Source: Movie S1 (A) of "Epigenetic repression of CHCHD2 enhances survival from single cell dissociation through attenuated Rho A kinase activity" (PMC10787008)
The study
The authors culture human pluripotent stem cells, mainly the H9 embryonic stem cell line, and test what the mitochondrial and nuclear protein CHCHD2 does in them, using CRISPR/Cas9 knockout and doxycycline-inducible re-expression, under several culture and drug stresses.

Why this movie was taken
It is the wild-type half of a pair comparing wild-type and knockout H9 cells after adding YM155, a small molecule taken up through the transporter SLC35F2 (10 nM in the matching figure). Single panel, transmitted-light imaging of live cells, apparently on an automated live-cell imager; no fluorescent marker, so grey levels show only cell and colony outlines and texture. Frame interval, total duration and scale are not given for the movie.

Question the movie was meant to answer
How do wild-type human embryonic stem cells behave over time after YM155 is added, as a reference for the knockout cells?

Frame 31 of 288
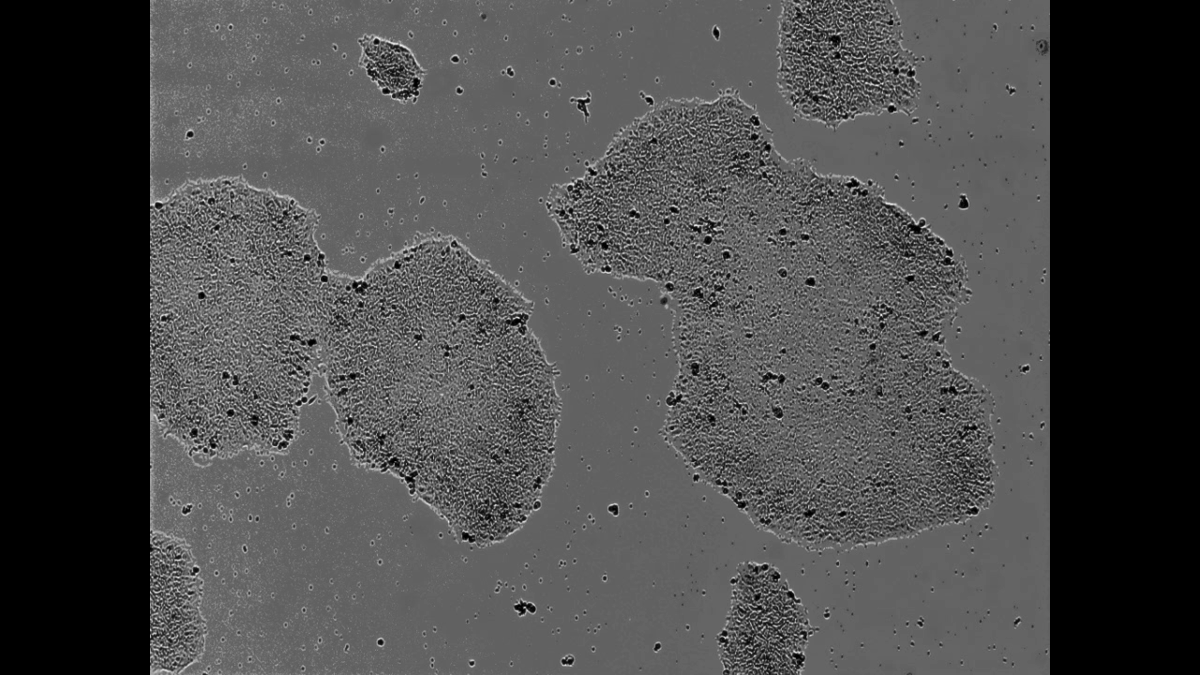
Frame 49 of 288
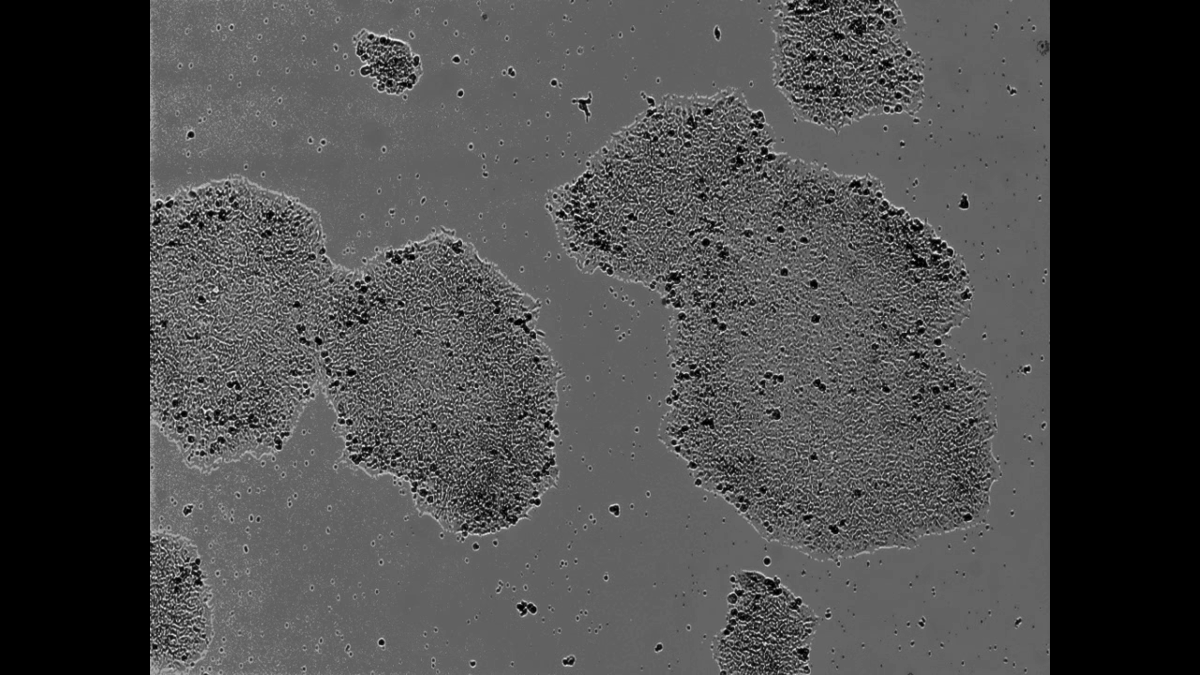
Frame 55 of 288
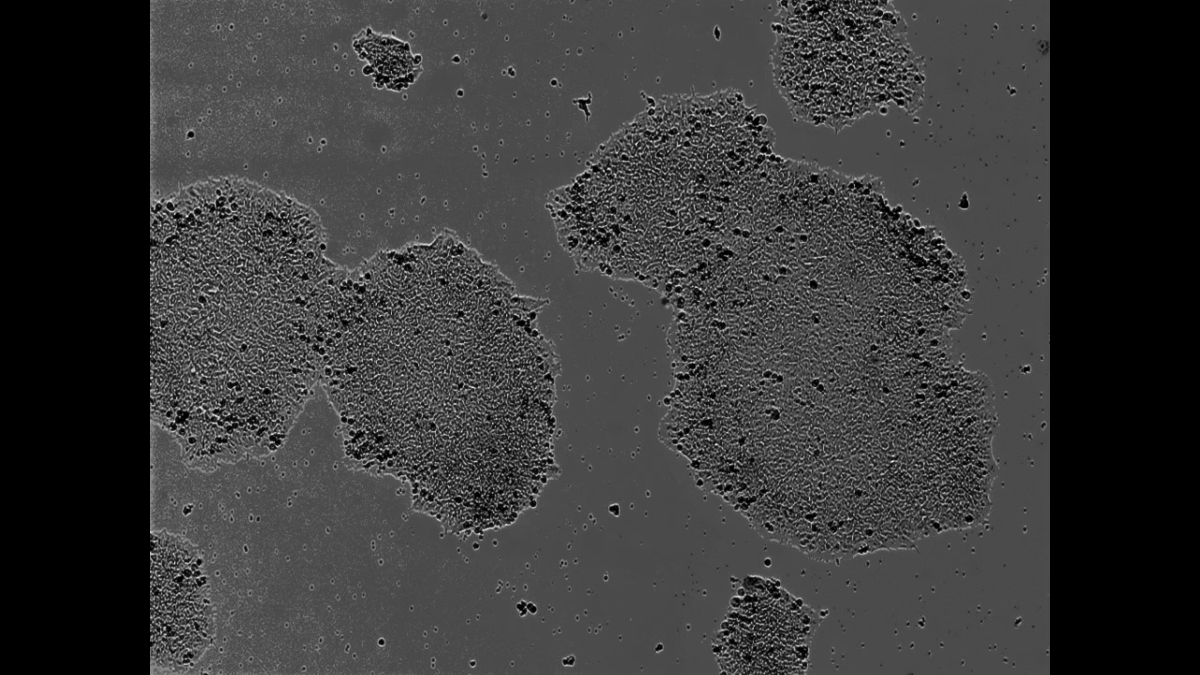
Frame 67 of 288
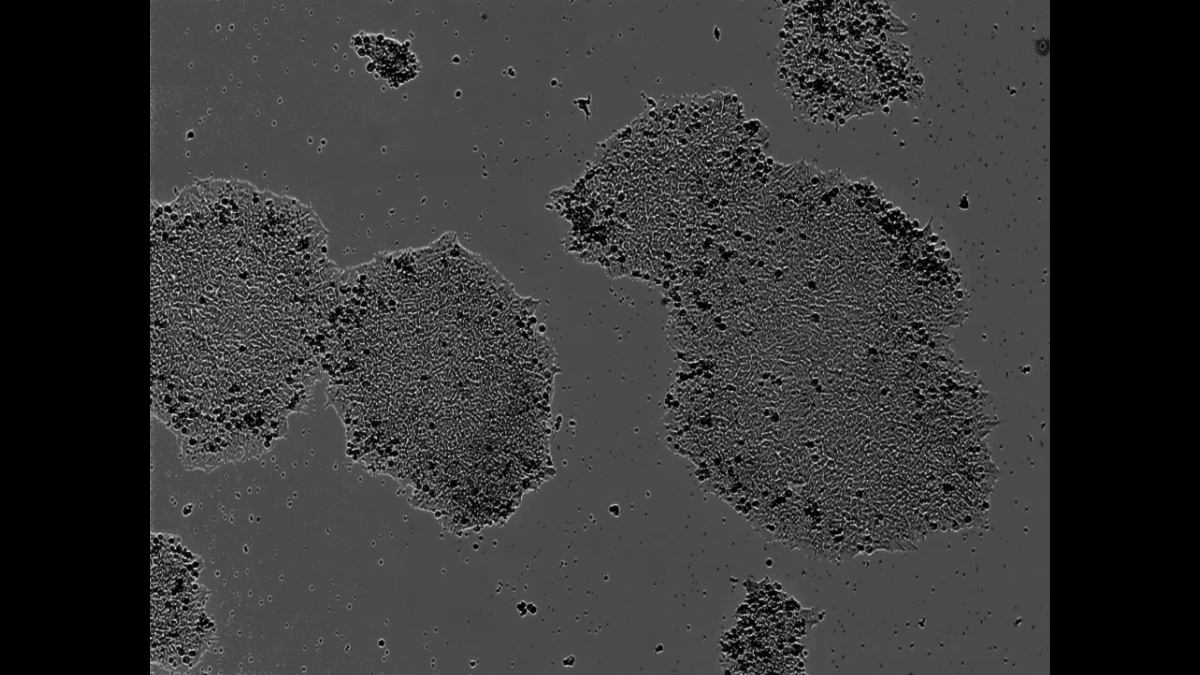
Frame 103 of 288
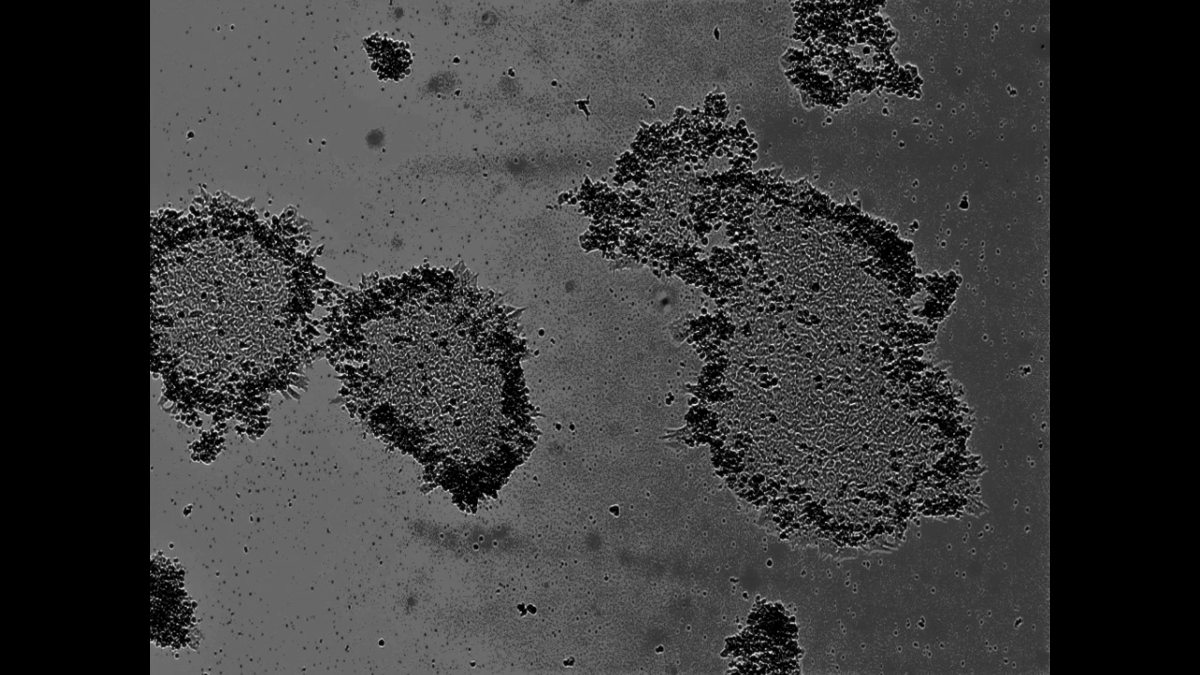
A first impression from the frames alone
Cell rounding is concentrated at colony edges while the cores stay flat. Seen: rounded dark cells gather in a submarginal band and merge into an almost continuous belt by about frame 103, while the centres keep a flat, cohesive texture. Known: edge cells of pluripotent colonies differ from central cells in tension and contacts. Inference: colony position sets when a cell responds to YM155, through SLC35F2 uptake, cell-cycle state, damage response or contact-dependent survival. All cells share the same medium, so a uniform drug action does not by itself predict this pattern.

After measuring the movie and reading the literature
Drug-treated stem-cell colonies round up rim first
In all three large wild-type human embryonic stem cell colonies filmed after the cell-killing drug YM155, cells in a rim roughly 100 micrometres deep rounded up hours before those in the centre; why is untested.

What is not known comes first: no marker of death, drug uptake or DNA damage is available by position, and no density-matched untreated control exists. The cause is therefore untested, and each condition is one field.

What is seen is clear. In 3 of 3 large wild-type colonies, cells round up first in a rim and hours later in the core. Dark rounded area is flat across the colony at frame 15, about 2 h. At frame 105, about 17 h, it is 37-55% at 12-36 px from the edge and 3-7% beyond 60 px. The rim is roughly 100 um deep. Cores are late, at about 21-23 h against 16-17 h, rather than spared. Three of four small colonies darken sooner than the large ones; the fourth, cut by the border, does not.

The rim is not made by movement. While it forms, the margin moves inward and the core is almost still. Shrinkage thickens it, but area falls only about 20% while dark fraction rises eightfold. The knockout field gains colony area and its main colony still gets a rim. At fixed frames, distance from the edge predicts rounding in both drug movies, with texture held constant.

Several results cut against a simple story. In the knockout, 3 of 4 colonies with a measurable core are rim-high at frame 201; the large sheet is slightly reversed, and one of the three was reversed earlier. Untreated wild type has a modest rim bias of its own, strong in one colony and absent in another, but no belt. The looser look of the rim at frame 3 adds little to distance as a predictor, so it is not the explanation I first took it for. A crowding test for drug depletion is near zero in wild type but -0.25 at one knockout frame.

Intrinsic sensitivity of edge cells is my first choice (0.4), supported by published differences in tension and proliferation. Easier release of edge cells (0.3) and depletion of drug by dense colonies (0.2) remain open. 'All cells share the same medium' does not ensure equal dose.

The paper uses these images only to show lower knockout sensitivity. Fig. 4A hints at the rim at 12 h and skips the belt; Figs 4B-G and 6E are bulk measurements. The nearest opened result is a constant-width edge band of BMP4 differentiation. What is left as new is the rim-first timing under YM155: a new case of a known edge effect. A live caspase reporter on size-controlled colonies, with labelled drug, would decide.

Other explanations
1. Edge release: equal damage everywhere, but edge cells are freer to round while packed neighbours hold core cells flat. Fits all brightfield data; untested. 0.3.
2. Diffusion-limited uptake or depletion of 10 nM drug: dense colonies receive less, or later, in the core. FOR: rim first, 3 of 4 small WT colonies ahead, the KO sheet slowest, and in KO at frame 105 crowded rim is less dark (partial rho -0.25). AGAINST: in WT the crowding effect is -0.02 to -0.07, and in KO it fades to -0.10 and 0 at later frames. Weak test, surroundings off-screen unknown, no labelled drug. 0.2. Same medium need not mean same dose.
3. Rounded cells carried outward: against, flow is inward. <0.05.
4. Passive compaction: thickens the WT belt, cannot start it. <0.05 as main cause.
5. Ordinary rim turnover: untreated WT has a modest rim bias (about twofold pooled; about eightfold in one colony at very low levels, 2.24 v 0.29, but none in another). YM155 could therefore partly amplify an existing bias; no untreated belt forms. <0.1 alone.
6. Focus, vignetting or display scaling: rings follow each colony outline; debris drift at most about 3 px. <0.03.

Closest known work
NEAREST, opened: PMC4585749. hESC colonies under BMP4 differentiate first at the edge in a band 149 +/- 59 um wide, constant across sizes; small colonies respond fully; edge cells have more actomyosin and traction. Same: an in-place edge band of similar depth. New here: rim-first rounding under YM155, over hours, with a 5-7 h core delay; in wild type 3 of 3 large colonies in one field.
Opened: PMC10064534, hiPSC edge cells have more F-actin, pMLC and Ki67; no cytotoxic drug. PMC6532689, YM155 analogues on hPSCs with JuLI images; word search found no colony-position result, figures not viewed. PMC5392904, YM155 in hepatic differentiation; edges mentioned only for residual pluripotent clusters.
Not opened: PMC9857087 (EpiSC centre v edge), PMC6802214 (actin ring).
Ten searches of titles and abstracts found no paper mapping YM155 or other genotoxic death against distance from the hPSC colony edge; a figure or movie elsewhere could show it.

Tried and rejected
(a) The drug-movie threshold found under 0.5% in nearly all large-colony bands of the untreated movies although dark cells are visible; replaced by a contrast-adapted detector, which catches many but not all of them. (b) Onset-based partial correlations disagreed (distance given texture 0.42 in a check, -0.10 to 0.12) because vacated pixels get a fill value; redone with dark density at fixed frames. (c) My first reading that loose texture explains the belt: weakened, texture adds little beyond distance. (d) 'All small colonies go almost at once': narrowed to 3 of 4 in WT. In KO the patch at upper left is small in view but had 0% at frame 105; its true size is unknown. (e) 'Independent of CHCHD2': dropped, KO is mixed (3 of 4 colonies with cores). (f) Flank and per-colony onset values of 26 in a check are fill codes, not used. (g) Outward transport: flow is inward.

